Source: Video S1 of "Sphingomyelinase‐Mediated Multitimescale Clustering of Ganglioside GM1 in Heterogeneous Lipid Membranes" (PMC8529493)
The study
The authors build artificial freestanding planar lipid bilayers in the hexagonal holes of a TEM grid and add the enzyme sphingomyelinase (SMase, from Bacillus cereus), which converts sphingomyelin to ceramide. The enzyme reaches only the top leaflet. They ask how the membrane and the glycolipid GM1 in it respond. No cells are present.

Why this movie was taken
It is the time-lapse behind the basic description of a membrane under SMase. Lipids: DOPC/DOPS/sphingomyelin/DPPS/GM1 60/10/25/4/1 mol%, plus 1 mol% Texas Red-DHPE and added cholesterol (about 30 mol%), at 23 °C. Single grey-scale panel, widefield fluorescence of Texas Red-DHPE, which prefers the liquid-disordered phase: before the reaction, brighter membrane is liquid-disordered and dark membrane is liquid-ordered. GM1 is not shown. Printed t is seconds since SMase action began; labels give time ranges (56-101 s first, 422-431 s last) at 3X speed, so the film seems to be joined excerpts, possibly with gaps. Scale bar 50 µm.

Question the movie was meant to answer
Does the membrane, its area or its phase pattern change during SMase action, and if so how, where and when?

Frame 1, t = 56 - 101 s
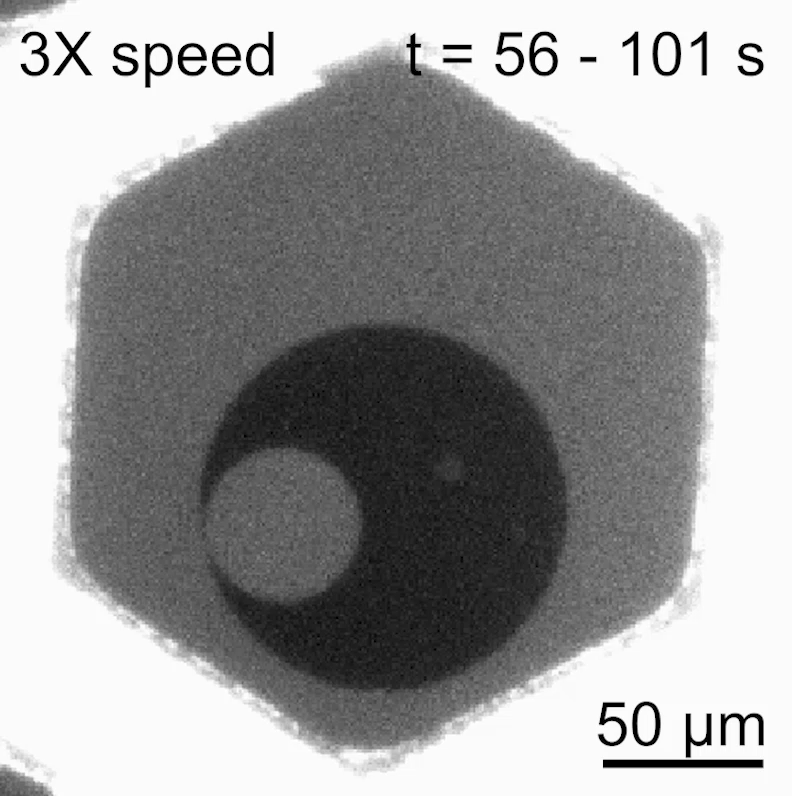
The membrane is a single fluid bilayer about 200 µm wide, spanning a grid hole and separated into two liquid phases. Sphingomyelin, saturated DPPS and cholesterol pack into a liquid-ordered phase that largely excludes Texas Red-DHPE, while unsaturated DOPC forms most of the dye-rich liquid-disordered phase. The strongly fluorescent rim is probably a thick lipid and solvent reservoir anchoring the bilayer, able to exchange area with it.

SMase removes the phosphocholine headgroup from sphingomyelin, leaving small-headed ceramide. In other membranes, ceramide packs tightly and displaces cholesterol from ordered domains. Because the enzyme reaches only the top leaflet, the experiment tests whether losing the ordered phase's main lipid on one side changes the phase pattern, area or shape of the whole bilayer.

By this first excerpt SMase has acted for about a minute, yet the phases remain well separated. One ordered domain, about 115 µm across, encloses a disordered island of about 50 µm that nearly touches its edge. Their smooth, circular borders show that both phases are fluid and that line tension minimizes the boundary. A faint spot of intermediate dye signal inside the ordered domain could be a small disordered patch, single-leaflet change or out-of-focus lipid; one frame cannot tell.

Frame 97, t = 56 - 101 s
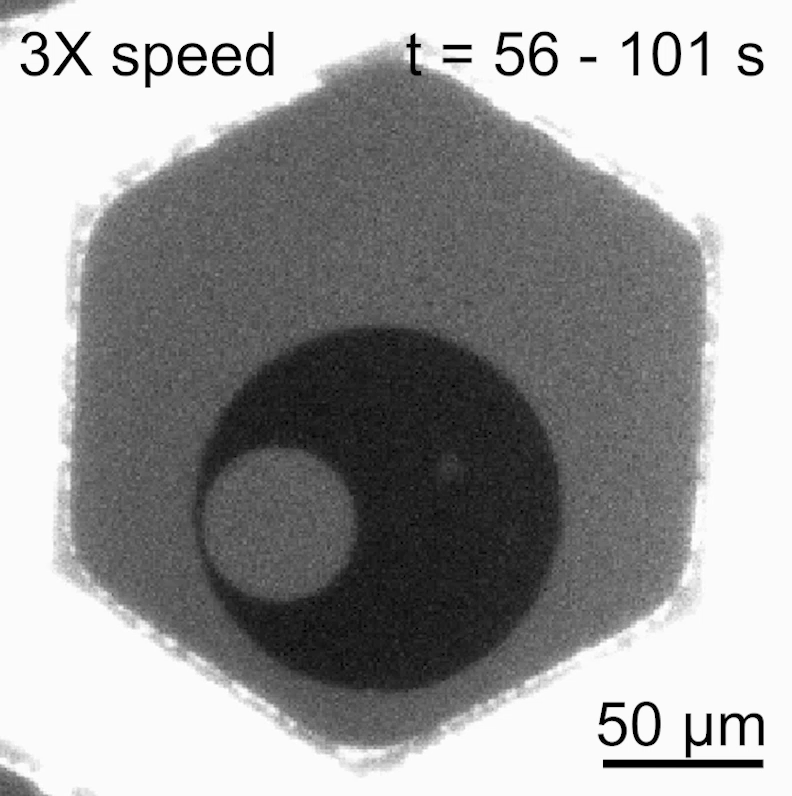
The two-phase membrane keeps its large-scale organisation while SMase acts, but its disordered phase already holds a few tiny dye-poor patches. Two or three faint specks, about 3 µm across, persist from image to image above the ordered domain; none is resolved elsewhere, including inside the island. They could be small ordered domains or ceramide-rich solid, made by early hydrolysis or present before the enzyme acted.

The large ordered domain and its disordered island remain round and sharply bounded, so line tension still dominates and neither phase has visibly lost its fluidity. They drift sideways together by 1-2 µm with no measurable change in diameter, and an ordered strip of about 2 µm keeps the island from merging with the surrounding disordered phase. Any ceramide made so far may be too little to convert one phase into the other, or lipid rearrangement may be compensating.

The faint spot inside the ordered domain has a smaller, dimmer companion nearer the outer edge. Both stay within about 1 µm while the domain moves past by little more than that, which is too small a difference to tell membrane patches from out-of-focus lipid.

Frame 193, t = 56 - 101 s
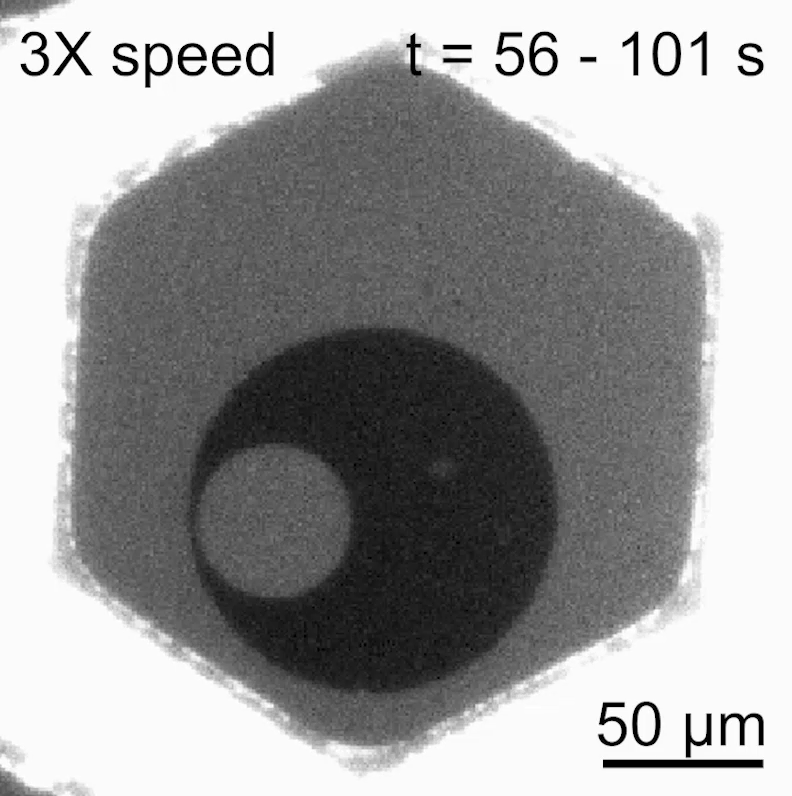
The membrane keeps its two large phases without measurable conversion. The ordered domain stays about 115 µm across and its disordered island about 48 µm, both round and sharply bordered, and the free membrane has lost at most about 1% of its area. Whatever ceramide the top leaflet has made has not abolished the line tension that keeps the borders circular. Slow hydrolysis and compensating lipid exchange both remain possible.

The two or three dye-poor specks above the ordered domain persist and gain a little contrast, without clear new ones. This fits slow growth of small ordered or ceramide-rich patches, though the change is close to the camera noise.

The domain and island drift together by 1-2 µm in the same direction, so this is probably slow flow of the fluid bilayer. The ordered strip between the island and the outer disordered phase persists at 2-3 µm, and the two have not merged.

Both faint spots inside the ordered domain now move 2-3 µm the same way. This makes out-of-focus lipid less likely: they may be small dye-containing patches or lipid attached to the ordered membrane, though their identity is unresolved.

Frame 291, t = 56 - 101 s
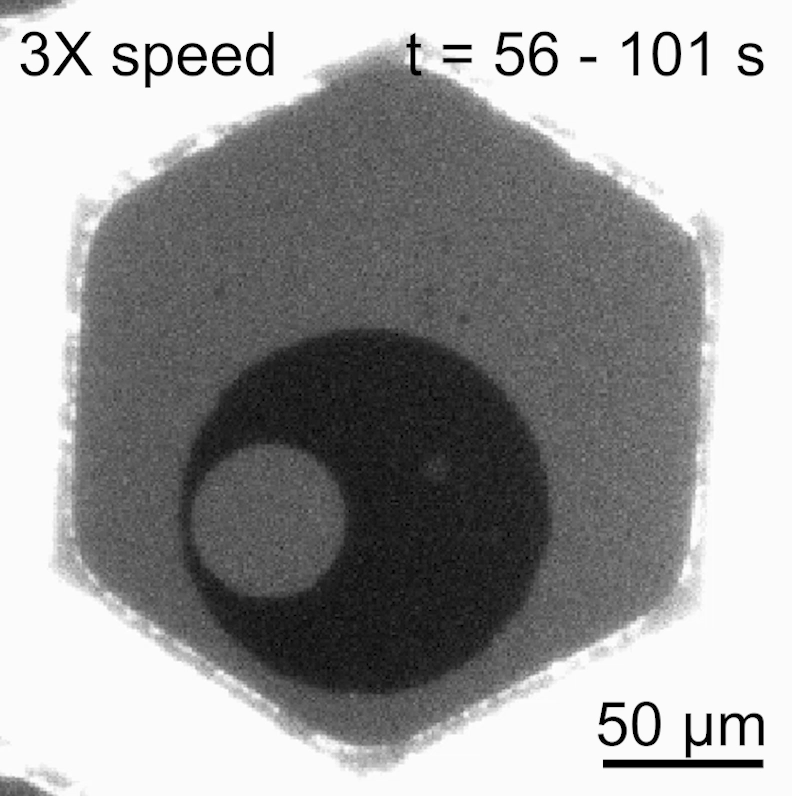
The disordered phase is gaining small dye-poor patches. The group of three specks above the ordered domain persists and darkens slightly, and another one or two, about 3 µm across, now sit elsewhere in the disordered membrane, one of them above the island's side of the domain. They last over many images, so they exceed camera noise. They are probably tiny ordered or ceramide-rich domains: ceramide made in the top leaflet could be shifting lipid packing and cholesterol enough to nucleate them, but patches carried in by flow would look similar.

The large ordered domain and its island keep their size within measurement error, so no net loss of ordered phase is resolved. The domain's border is still close to circular, with at most a hint of flattening. Domain and island drift another 2 µm or so together, and both faint spots inside the ordered domain move the same way, strengthening the case that they are attached to that membrane. The ordered strip beside the island remains intact and is perhaps slightly wider.

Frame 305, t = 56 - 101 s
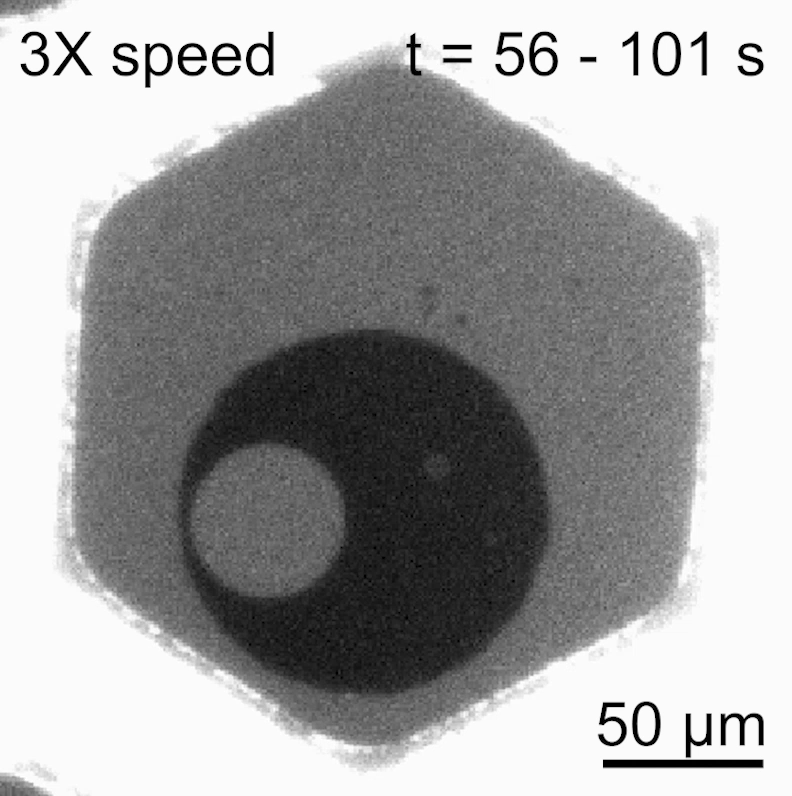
The membrane shows no real change over this second or so. The dye-poor specks in the disordered phase, including the group of three above the ordered domain, the one on the island's side and a faint one toward the grid edge, persist with about the same contrast. None has dissolved, and patch formation is too slow to see on this timescale.

Inside the ordered domain, the faint dye-containing spot, about 7-8 µm wide, and its smaller companion stay in place. The larger one is wide enough to resolve, yet much dimmer than the disordered island. That would fit disorder in only one leaflet, as one-sided ceramide production might cause, but lipid attached to the membrane could also explain it.

The ordered domain and island keep their sizes, so no net phase conversion is resolved. The domain's outer border has begun to flatten very slightly in places, while the island's stays circular. The whole field brightens by about a tenth, in both phases alike, which reflects illumination and not dye redistribution.

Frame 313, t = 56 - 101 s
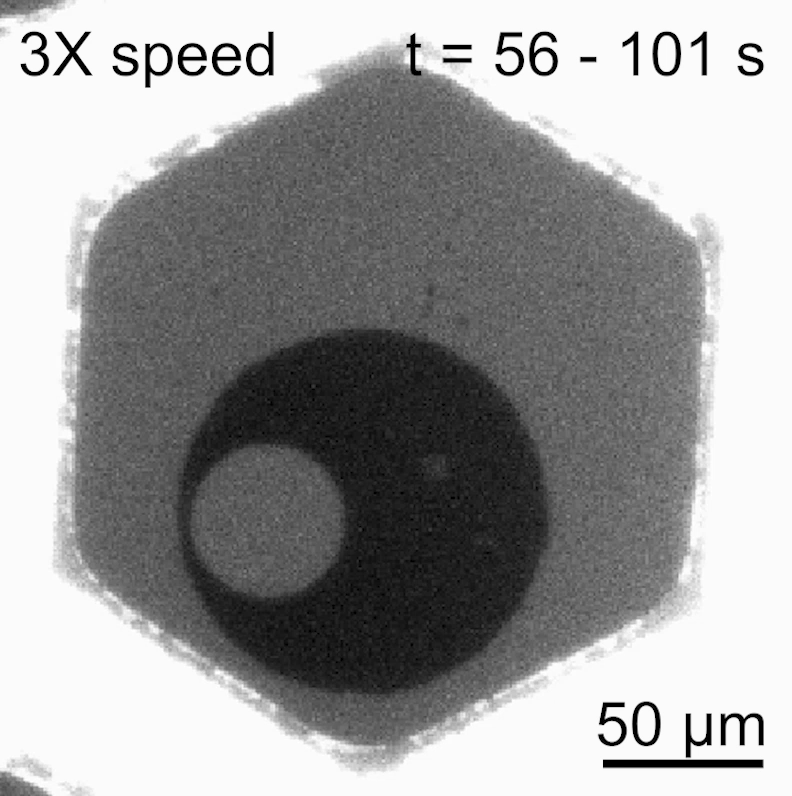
The membrane keeps its two-phase organisation. The ordered domain remains about 115 µm across and its disordered island about 48 µm, with the thin ordered strip between them intact. Any ceramide formed so far still has not measurably converted one phase into the other.

The small patches do not change in this interval, which lasts less than a second. The group above the ordered domain, the speck on the island's side and the faint one toward the grid edge all keep their places and contrast within camera noise, so there is no dissolving, merging or nucleation to explain. The two faint spots inside the ordered domain also stay put. Only the overall brightness returns to its earlier level, in both phases alike, so the brief brightening was illumination.

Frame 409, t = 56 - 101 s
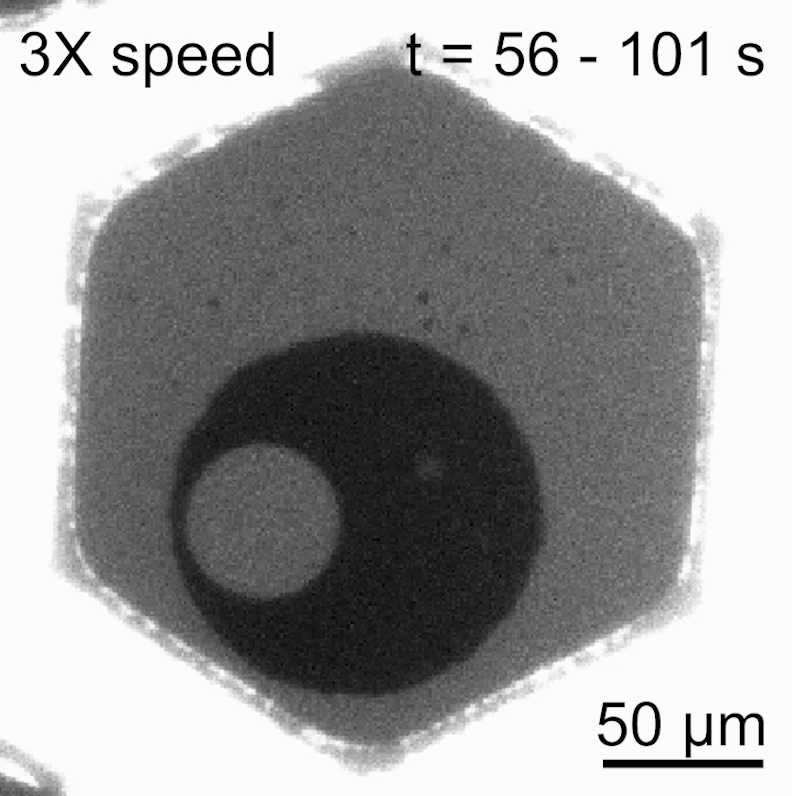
The ordered domain's outer border is losing its perfect circle. Shallow flattened stretches and blunt corners deepen along it, and they stay at the same places on the border through the interval, while the domain's area is unchanged. Corners that keep their positions are not what a wavering, low-tension border should give. They fit better with local stiffening by ceramide-rich solid, although a fluid border with too little line tension to round off slow distortions cannot be excluded. The disordered island, about 48 µm wide, stays round, so the change is not evident on its border.

Dye-poor specks in the disordered phase roughly double, from about six or seven to about thirteen, and appear on several sides of the domain. Most persist while drifting about 2 µm with it, so they are real membrane features. They are probably nucleating from the disordered phase as ceramide accumulates, as small ordered domains or solid ceramide-rich patches. The two faint dye-containing spots persist without growing.

The free membrane has lost 2-3% of its area since filming began, as its edge at the lipid rim retreats by about a micrometre. Tighter packing of ceramide or uptake of lipid by the rim could cause this.

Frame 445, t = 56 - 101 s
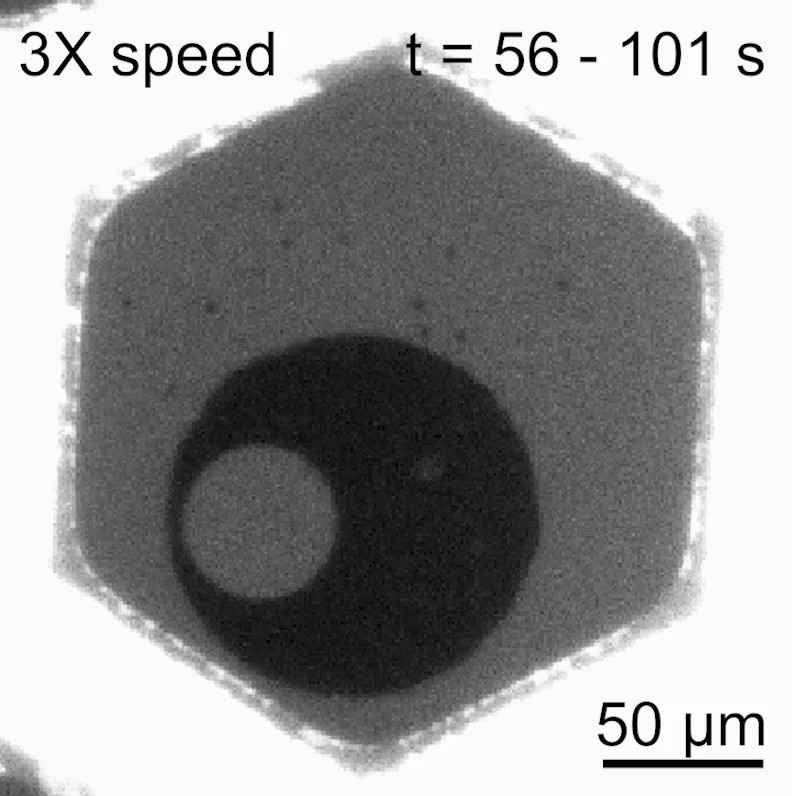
The ordered domain's border stays out of round, with the same corners and flattened stretches as before, so line tension is not restoring a smooth circle. The persistence favours local stiffening by ceramide-rich solid, though slow relaxation of a fluid border would look the same. The disordered island stays round, and both keep their size, so no net phase conversion is resolved.

The dye-poor specks in the disordered phase persist as discrete patches, about a dozen in all. They share the large domain's sideways drift of 1-2 µm by unequal amounts, and the cluster above it also moves 1-2 µm closer to its border, so the disordered membrane is flowing relative to the domain. The nearest specks almost reach the border without visibly joining it. The fainter of a pair toward the grid edge becomes hard to see as the whole image dims, so its loss cannot be inferred.

The free membrane keeps shrinking slowly at its rim.

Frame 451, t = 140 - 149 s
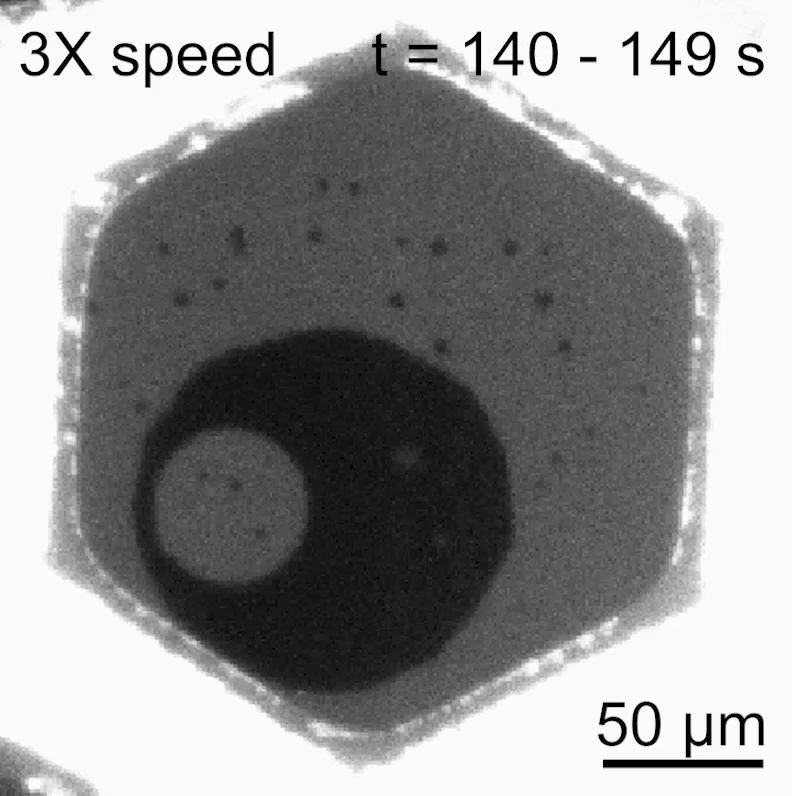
Ceramide-driven reorganisation probably now occurs throughout the disordered phase, including where it is isolated. After an unfilmed gap of about 39 s, dye-poor patches outside the ordered domain rise from about a dozen to about twenty and are darker and larger, many about 4-5 µm across, and three small ones sit inside the disordered island. The ordered ring around the island is unbroken, so these patches probably nucleated there; in-plane flow from outside is a weaker explanation. Small ordered domains and ceramide-rich solid both remain possible. One elongated patch looks like two in contact that have not rounded up.

The ordered domain's outer border is much more faceted, with several corners, while the island's stays circular. This could reflect stiffening along the outer edge or slow relaxation after small patches joined it, but no joining was seen. The domain is about 2% wider but its area is unchanged, so it has been reshaped and has not grown; the island remains about 48 µm.

Both have moved about 9 µm toward the grid edge, and the strip between island and outside is now about 6 µm. The free membrane has lost about 3% more of its area across the gap. Its edge, marked by a beaded line, has retreated from the grid by up to a few micrometres. Tighter ceramide packing, or uptake of lipid by the rim, could draw it in.

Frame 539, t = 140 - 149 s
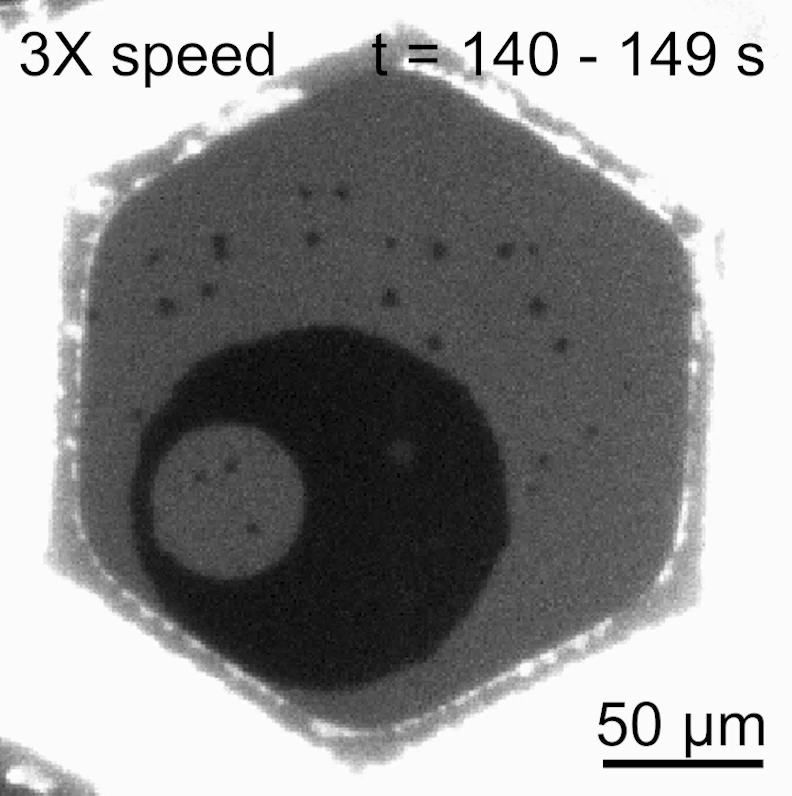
The membrane is flowing more than it is reacting over these few seconds. The patches in the disordered phase keep the same number and size. Those nearest the grid edge, on the island's side, move up to about 5 µm, while others, like the large domain and island, move only 1-2 µm. Uneven drift shows that the surrounding disordered membrane is still fluid and shears past the ordered domain. Inside the island, one patch shifts about 5 µm relative to its neighbours, so that membrane is fluid too.

The elongated patch travels with the flow without rounding up, and no patches visibly merge. In other membranes, fluid ordered domains this small usually round within about a second, so ceramide-rich solid, or two patches stuck together, now looks more likely than a simple fluid domain.

The ordered domain keeps its facets and its area, with every corner in the same place. That fits a stiffened edge, but slow relaxation of so large a border remains possible. The island stays round.

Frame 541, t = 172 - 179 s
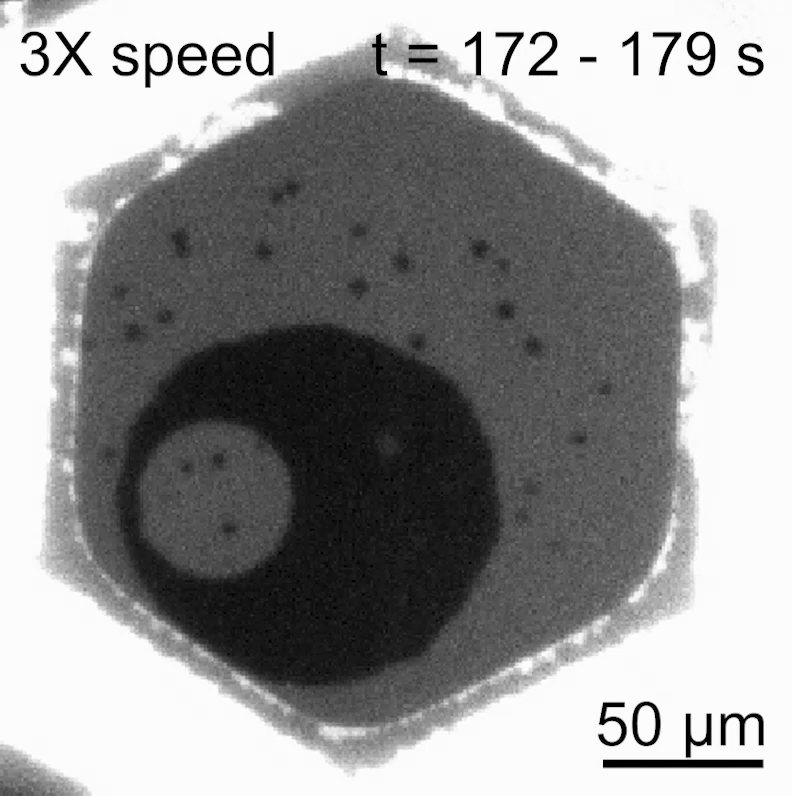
The disordered membrane is carrying its dye-poor patches around the ordered domain without making many more of them. Across an unfilmed gap of about 23 s, the patches keep roughly the same number and grow slightly, to about 5 µm. Those above the domain shift toward the island's side by up to about 10 µm relative to the grid, and those beyond the island slide down past it, so this phase is still fluid. A few patches on the opposite side look darker, which would fit continued ceramide-driven growth.

The patches meet but do not fuse. Two that were about 11 µm apart now nearly touch yet keep separate outlines, the elongated patch still has not rounded, and one beside the domain's border remains unjoined. This strengthens the case for ceramide-rich solid, though repulsion between fluid domains could also delay merging.

The ordered domain keeps its corners and its area across the gap, making a stiffened edge more likely than slow relaxation. The island stays round and about 49 µm wide, with its three patches still separate. The free membrane loses another 2% or so of its area as its edge pulls in from the rim and its corners round off, so the loss comes from the disordered phase, not from the ordered domain.

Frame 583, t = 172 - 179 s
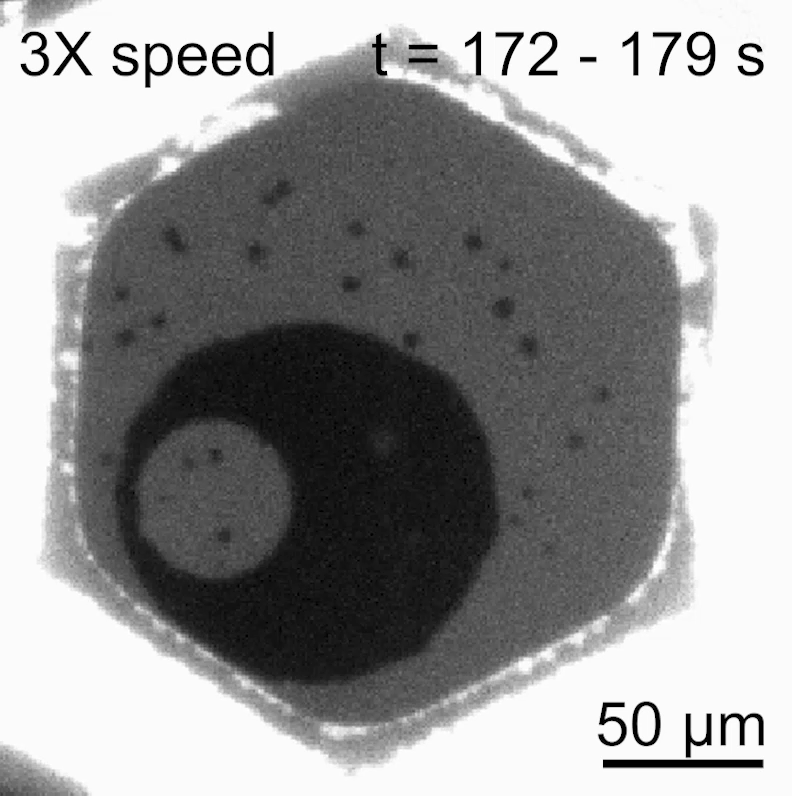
The patches behave as small rigid bodies carried by fluid membrane. The pair that nearly touched outside the ordered domain now forms one elongated, two-lobed patch, which looks like contact without coalescence. The older elongated patch near the grid edge keeps its length as it drifts, without rounding. Both fit ceramide-rich solid better than liquid ordered domains, although at this resolution the pair could still be separated by a thin gap.

The disordered phase continues to shear slowly. Most patches move up to 2-3 µm, by unequal amounts, and the one beside the ordered domain slips along its border without joining. Inside the island, one patch moves 2-3 µm away from the other two, so that membrane remains fluid. No clear new patches form.

The ordered domain keeps its area and its faceted outline unchanged. Line tension in a fluid domain should blunt such corners, so their persistence further favours a stiffened edge, probably through ceramide-rich solid. The island's border stays round.

